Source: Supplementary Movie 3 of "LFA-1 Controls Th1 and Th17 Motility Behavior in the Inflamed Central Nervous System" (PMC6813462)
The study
The authors use two-photon microscopy in living, anaesthetised C57BL/6 mice with EAE, a model of multiple sclerosis, to film transferred myelin-specific (MOG35-55, 2D2 TCR) Th1 and Th17 cells in the subarachnoid space of the exposed lumbar spinal cord, and test the role of the integrin LFA-1.

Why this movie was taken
It is the 'before' recording of a before/after pair for Th1 cells at the disease peak (clinical score 4); no anti-LFA-1 antibody has been applied yet. Cells were injected intravenously 48 h before imaging. Blue: labelled Th1 cells. Red: blood vessels, from Qdot 655 injected intravenously. Thin lines drawn on the image: cell tracks. Single 3D-rendered panel in a grid box; z-stacks about 70 µm deep. The printed clock runs from 0 to about 30 min over 36 frames (about 52 s apart). Scale bar 50 µm.

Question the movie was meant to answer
How do the Th1 cells move, in speed, path shape and position relative to vessels, before the antibody is applied?

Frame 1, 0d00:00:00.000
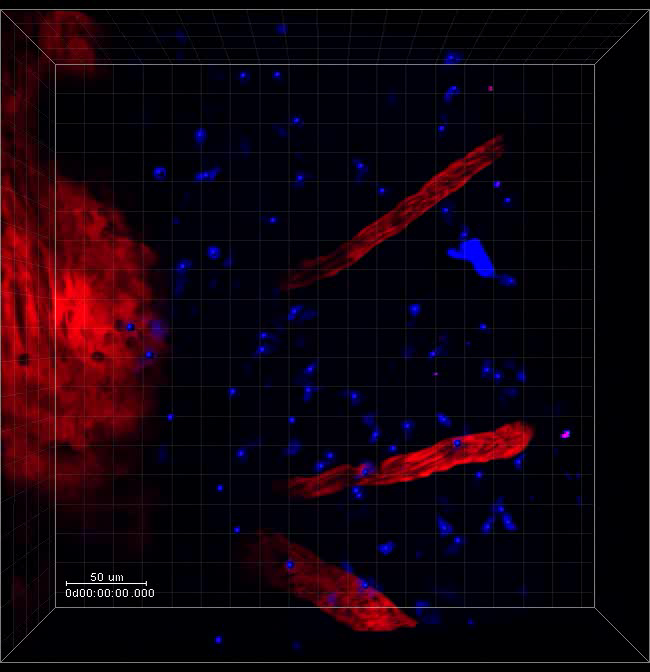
The inflamed leptomeninges of the lumbar cord are a staging site where myelin-specific Th1 cells, having left the blood, search for antigen before or while invading the tissue. In EAE generally, T cells arrest on pial vessels through integrins binding endothelial ligands, cross the wall, then crawl through the subarachnoid space, sampling local antigen-presenting cells. LFA-1, which binds ICAM-1, is established in vascular adhesion; the experiment asks whether it also supports movement once cells are outside, and this recording supplies the untreated baseline.

At peak disease, 48 h after transfer, many Th1 cells already lie outside the Qdot-filled vessels, dispersed tens of micrometres from them rather than lining them as cuffs. Most are compact and rounded; some are elongated, consistent with polarised crawling, though a still frame cannot show it. Blood plasma fills a very wide vessel, probably a vein, and three narrower ones; their lengthwise streaks suggest flowing blood cells. Cell-sized dark gaps in the wide vessel are probably unlabelled leukocytes excluding dye. One Th1 cell occupies such a gap, so it may be in the lumen, but other overlaps could be cells above or below a vessel. The large, intensely labelled body could be a cell clump or debris. No tracks exist yet, so speed and path remain unknown.

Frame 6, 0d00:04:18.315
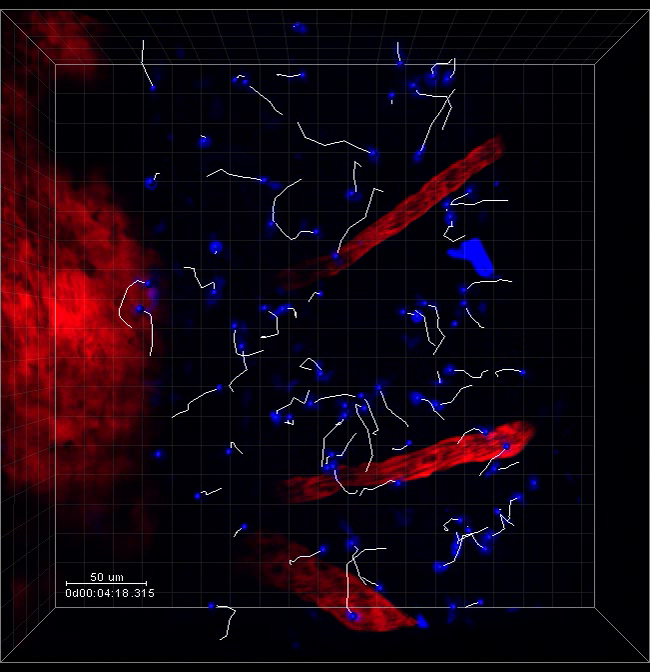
Most Th1 cells are crawling under their own power, and each picks its own heading. Neighbours travel in opposite directions and several curve or turn sharply, which argues against tissue drift or cerebrospinal fluid carrying them. The fastest cover roughly 50-65 µm of path in 4.3 min, about 12-15 µm/min, while a few barely leave their starting points. Actin-driven protrusion and myosin contraction probably power this, with slow cells perhaps pausing on antigen-presenting cells; the movie labels none of these.

Most paths run through the space between vessels, although some skirt or cross the narrow ones. At the wide vessel, two cells creep along its margin at roughly 8-10 µm/min and one arcs back on itself. They are therefore not free in the bloodstream, but could be crawling on either face of the wall. The large labelled body has not moved, which favours a clump or debris. Whether this roaming needs LFA-1 remains untested here.

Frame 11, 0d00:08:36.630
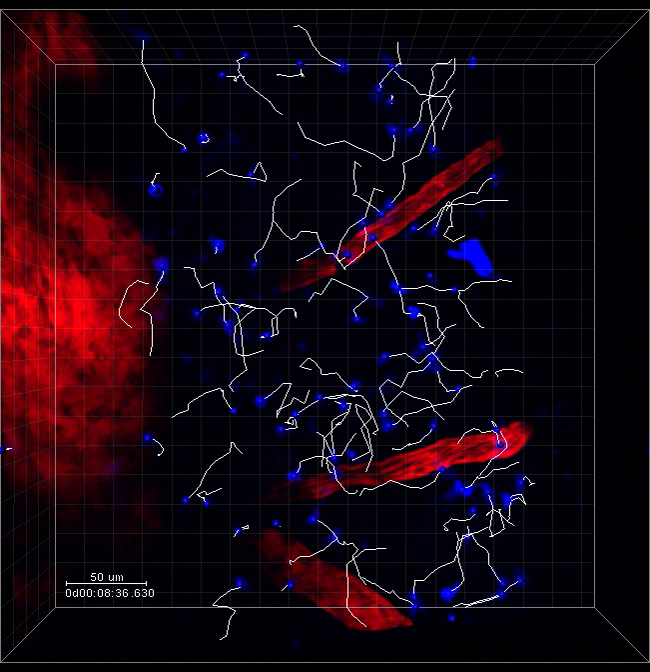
The Th1 population keeps roaming without slowing or settling into a common direction, so this is sustained motility rather than a brief burst. The median cell still steps at about 5 µm/min, as it did in the first four minutes. Paths lengthen faster than cells gain distance, because many cells turn or double back. Between the two lower vessels, several loop through the same patch, roughly 30-50 µm across. Such local resampling would suit a search for antigen; matrix strands or unlabelled cells may steer them.

Speed also depends on the cell. Of three rounded cells beside the wide vessel, two have stayed within about 5 µm of their starting points for 8.6 min. That suggests prolonged arrest, perhaps on an antigen-presenting cell, although a dying cell could look similar. The third creeps steadily one way, about 11 µm in all, so it is slow rather than arrested.

Vessels do not appear to trap the rest: one cell continues along the wide vessel's margin and another follows a lower vessel's edge, both at about 6-7 µm/min, while others approach or cross the upper narrow vessel. Which side of the wall they occupy remains unresolved.

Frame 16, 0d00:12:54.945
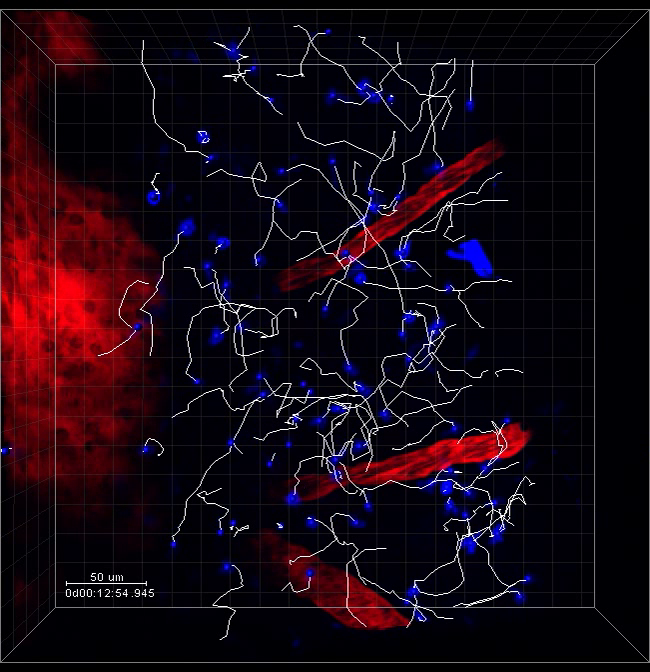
At least one Th1 cell now appears to be inside a vessel, crawling along the wall. It appears abruptly in the wide vessel at about 10:20, within a cell-sized gap in the Qdot plasma, then moves roughly 30 µm to the vessel margin in 2.6 min. At about 12 µm/min, it is far too slow to be carried by venous flow. It probably arrived in the blood, arrested and began crawling; climbing into the imaged depth is an alternative. In EAE generally, such crawling precedes crossing and depends on integrins; none is labelled here.

The cell that had followed this vessel's edge now moves outward at about 7 µm/min, ending some 20 µm from the visible margin. This supports an outside position, but no crossing is resolved.

Elsewhere, roaming continues: one cell travels about 40 µm beyond its arc, while cells keep revisiting the looping patch. After 13 min, two of the three rounded cells are still within 10 µm of where they began, whereas the third has crept about 16 µm, only 1-2 µm/min.

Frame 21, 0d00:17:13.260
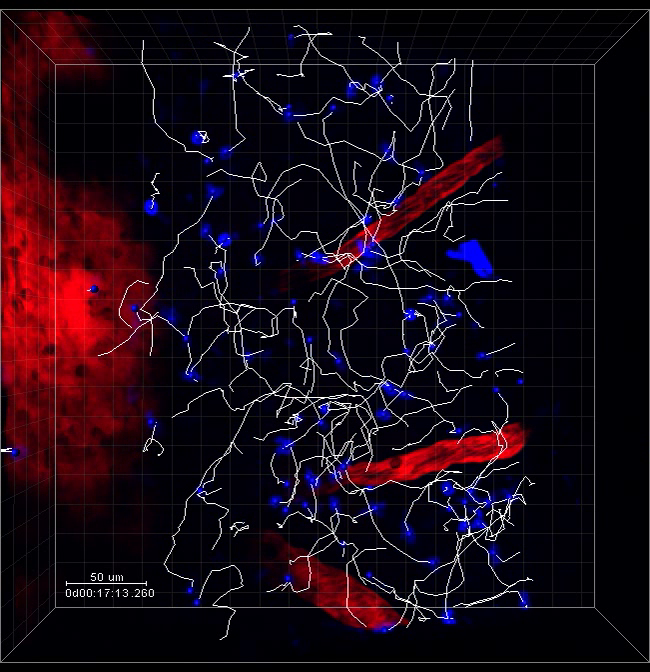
Traffic at the wide vessel continues, and one Th1 cell now moves from its margin into the surrounding space. It lies roughly 20 µm out after short runs separated by near-pauses, averaging 6-7 µm/min. Its path joins that of the cell I placed inside the vessel, so it may have crossed the wall. However, no hold-up at the wall is resolved and a second cell meets it at the margin, so that earlier cell could instead have been crawling on the outer face.

A stronger luminal candidate appears abruptly at about 16:20, round and inside a gap in the plasma dye. It shifts only about 4 µm by the next time point, as expected of a newly arrested cell beginning to crawl, although slight depth drift could also bring a cell into view.

Outside, fast crawling has not declined: one cell runs almost straight for some 35 µm, then turns, at roughly 13 µm/min. More cells are holding still, however. About 15% now keep their place for at least 2.6 min, against about 9% in the first eight minutes, so more may be stopping on antigen-presenting cells. The creeping rounded cell gains only about 6 µm.

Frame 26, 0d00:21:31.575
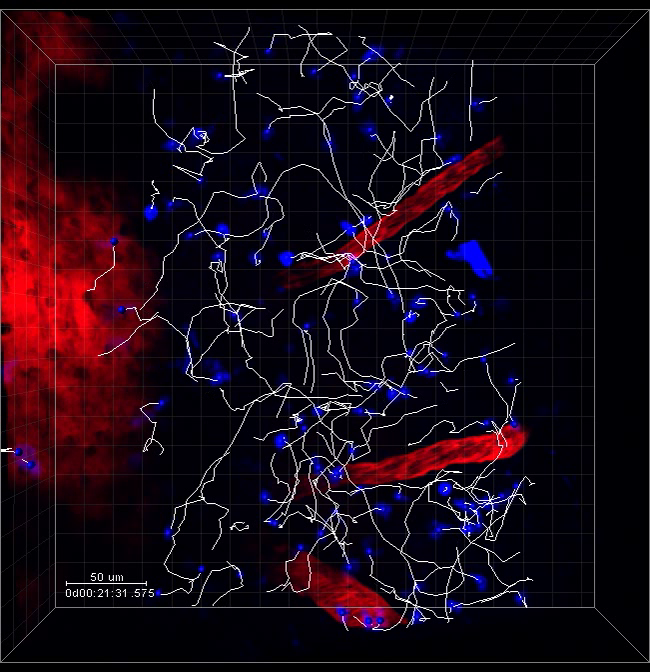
The newly arrived Th1 cell now crawls over the wide vessel's inner region, as expected if it had arrested in the blood and then polarised. It covers about 35 µm in 4.3 min, roughly 8 µm/min, alternating longer and shorter steps as it heads toward the margin, and stays within the plasma-filled area. A luminal position fits, but depth is unresolved and a cell crawling on the outer face above the vessel would project the same way.

A second cell waits almost motionless at the margin for over 3 min, then steps about 8 µm back over the vessel. It may be probing the wall for an exit, but no crossing occurs, and a pause on the outer face would look similar.

Rounded cells also collect over one end of the lowest vessel, three by the end, probably adhering to its wall from one side or the other. Elsewhere, roaming persists with no common heading, but the population is slowing: the median step is now about 4 µm/min, against about 5 at the start, and two of the rounded cells beside the wide vessel remain nearly arrested. Older track segments have dropped off, so fewer lines do not mean less movement.

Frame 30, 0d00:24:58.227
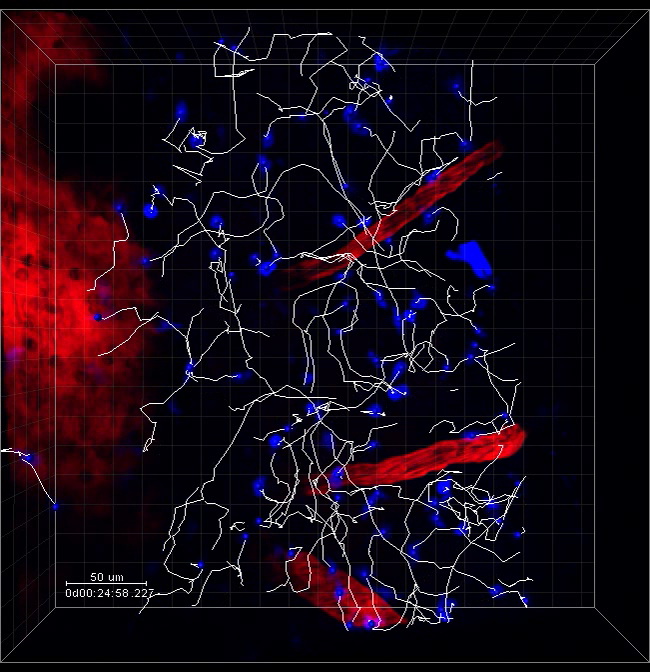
The wide vessel's wall is a two-way contact zone, and the best luminal candidate has now reached it. This Th1 cell slows at the margin to about 3 µm in 52 s, then advances roughly 17 µm along and slightly beyond the fading plasma edge in 1.7 min. That would fit arrest, crawling and exit, but also continued crawling inside a poorly filled rim, so crossing is not shown.

The cell that had waited at the margin takes one step of about 11 µm farther over the vessel, then nearly stalls. Another approaches from outside, covering about 30 µm at 9 µm/min to reach the edge. A marginal position therefore does not identify a newly emigrated cell.

Over the lowest vessel, the gathering of about four cells at 23:15 is largely transit. One comes from the space beside the vessel and crosses its whole width by 24:58, with one near-pause; another crosses and leaves over the opposite edge; two stay. Such free passage is easiest on the wall's outer face. Across the field, nearly a fifth of the cells hold their place, about twice the early share, while others still roam; the brightest rounded cell beside the wide vessel has stopped creeping.

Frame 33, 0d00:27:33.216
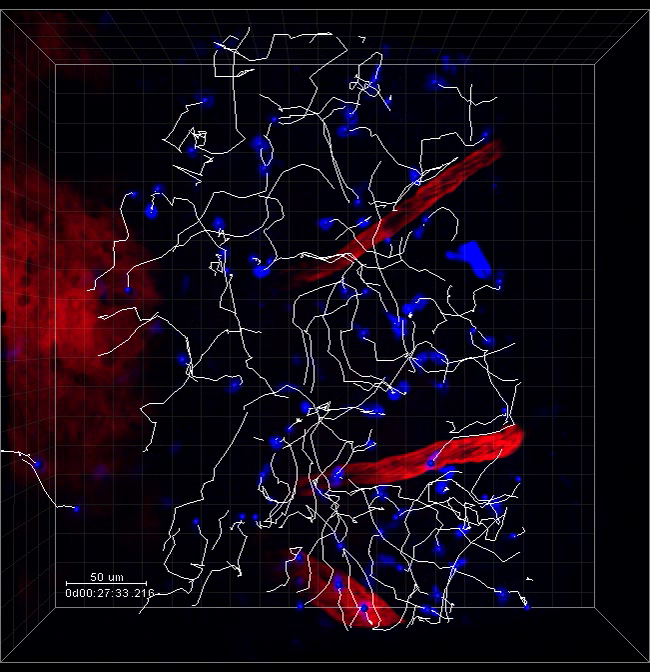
A Th1 cell arriving from outside now crawls over the wide vessel. It follows a sharply bent path of about 25 µm in 2.6 min, roughly 10 µm/min, and remains over the plasma. Crawling on the wall's outer face is simpler than re-entry into the blood, so lying over the plasma does not by itself place a cell in the lumen.

The earlier luminal candidate now lies beyond the visible plasma, slowing from about 9 to 3 µm per time step. This would fit recent exit, but no crossing is resolved.

The cell stalled over the vessel reverses by about 6 µm, then disappears between 25:50 and 26:42. It may have detached into the blood; because the wide vessel starts to dim then, while the narrow ones stay bright, signal loss on that side is equally plausible.

On the middle vessel, another cell follows the edge, then turns across it at roughly 12 µm/min. The untreated population now moves less than at the start: the median step is about 3.6 µm/min rather than 5, and about a fifth of the cells hold their place. The fastest tenth still exceed 10 µm/min, so more cells are stopping rather than all losing motility, although a shift in depth could also bring slow cells into view.

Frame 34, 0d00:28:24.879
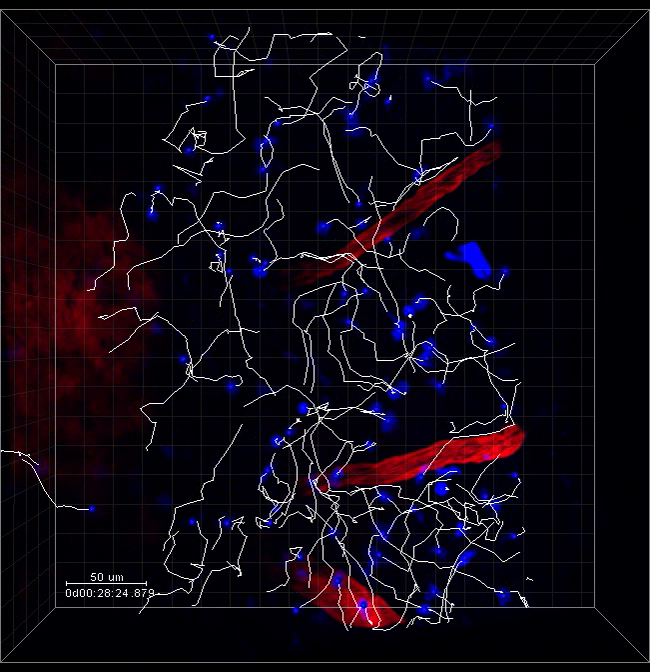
The Th1 cell that had crawled from outside onto the wide vessel has probably faded from view rather than slipped into the blood. A weak trace remains near its last position, and a neighbour just outside the margin disappears in the same 52 s. The wide vessel's plasma signal is down to about a quarter, the upper narrow vessel has lost over a quarter, and the two lower ones under a tenth. Th1 signal falls with the same gradient, strongest beside the wide vessel. Clearance of Qdot from the circulation would dim all vessels alike and spare the cells, so this is optical loss spreading from one side, and cells lost there cannot be read as detaching or leaving.

Elsewhere, the contrast between roaming and slow cells persists. The cell crossing the middle vessel reaches its opposite margin at roughly 8 µm/min, which suggests it is not held at that wall, and others in the surrounding space make steps of about 10 µm. Two rounded cells over the lowest vessel shift only about 2 µm. One has been creeping across it at about 2 µm/min since 22:23, so it is crawling slowly rather than firmly arrested. Their side of the wall remains unresolved.

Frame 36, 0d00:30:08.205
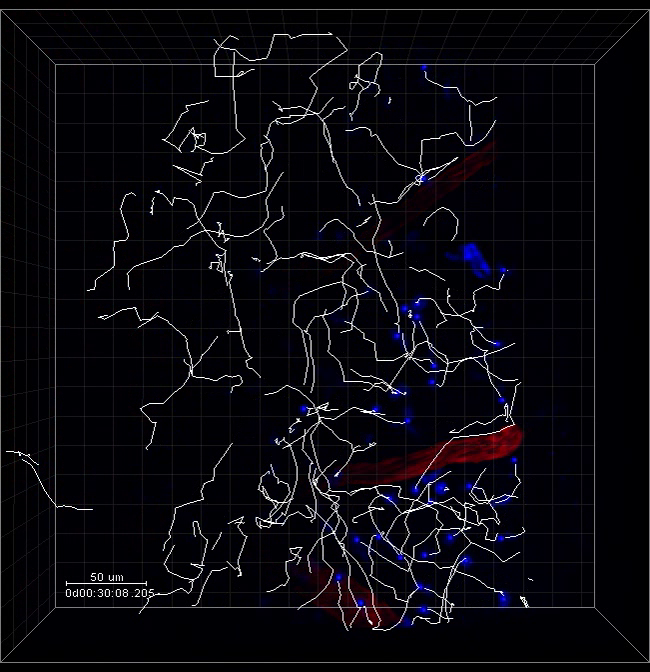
The Th1 cells that remain visible are still crawling as the untreated baseline ends, so the emptying of the field does not mean they have left or stopped. Signal is lost progressively from the wide-vessel side: many Th1 cells vanish together, Qdot plasma fades to roughly a tenth to a third in all three narrow vessels, and even the immobile large body dims. This broad loss points to focus or optical coupling. It also means the brightest rounded cell beside the wide vessel cannot be assumed to have detached or died.

Where signal remains, one cell between the upper and middle vessels moves about 13 µm in 1.7 min, roughly 7 µm/min. The cell that crossed the middle vessel steps clear of its far margin, so that wall did not hold it. Two over the lowest vessel shift only about 2-3 µm. Before antibody, then, most cells roam along winding, uncoordinated paths, mainly between vessels, while a minority, growing over the half hour, hold still or creep. Whether LFA-1 supports either behaviour requires the paired recording.

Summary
In the inflamed lumbar meninges, myelin-specific Th1 cells patrol by crawling through the space around pial vessels, probably sampling antigen-presenting cells. At 0:00 many already lay outside the Qdot-filled vessels. By 4:18 most were moving on independent headings, which argues against drift or fluid flow. By 8:36 paths had become winding, with several cells looping through one patch, while two rounded cells beside the wide vessel barely moved and a third crept. From about 10:20, cells appeared abruptly over that vessel and crawled far more slowly than venous flow would carry them. They may have arrested in the blood and crawled toward an exit, but no wall crossing was resolved. By 27:33 a cell arriving from outside was also crawling over the plasma, so overlap with a vessel does not prove a luminal position. Roaming persisted with no common direction, but the population gradually slowed as more cells held still: about 9% early, about a fifth by 27:33. By 30:08 signal had faded across much of the field, an imaging loss rather than departure of the cells.

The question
The movie answers partly. Untreated Th1 cells step at a median of about 5 µm/min in the first 8 min, the middle half at roughly 3-8.5 and the fastest tenth above 11. The median falls to about 3.6 by 25:50, before signal is lost, while the fastest steps stay near 10. In related leptomeningeal recordings at EAE onset, untreated Th1 cells averaged 3.8 µm/min (PMC10151683). Paths turn, loop and double back, with occasional straight runs and no shared direction (8:36, 21:31, 27:33). Most movement lies between vessels; some cells skirt, cross or pause over them, without durable trapping of most cells. That pattern is clear. True three-dimensional speed, straightness and side of the vessel wall are not, because paths are read from a projected view, and a depth shift could contribute to the slowing. LFA-1's role cannot be judged without the paired recording, and a baseline that is already slowing complicates a simple before/after comparison.

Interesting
1. Several Th1 cells seem to share routes: tracks run side by side between the upper and middle vessels (21:31), and loops revisit one patch (8:36). Matrix strands or resident cells may guide them. Moderately sure of the overlap, unsure of guidance, since depth is projected. Test: image collagen by second-harmonic generation alongside labelled macrophages, and compare overlap with randomised tracks.

2. More Th1 cells stop as time passes: those holding their place for 2.6 min rise from about 7 to about 20, while visible cells rise only from about 80 to 95. Antigen-driven stops, phototoxicity or a depth shift could explain this. Sure of the count, unsure of cause. One rounded cell stays within about 6 µm for 18 min, whereas two of four cells over the lowest vessel simply cross it (23:15-24:58). Test: calcium or NFAT reporters, MHC-II blockade, a death marker and an untreated recording twice as long.

3. Th1 cells approach and leave the wide vessel's margin, possibly crawling on both wall faces (17:13-27:33). Approach from outside is well supported; luminal crawling and exit are tentative. Test: label endothelium and basement membrane, with faster, finer depth sampling.

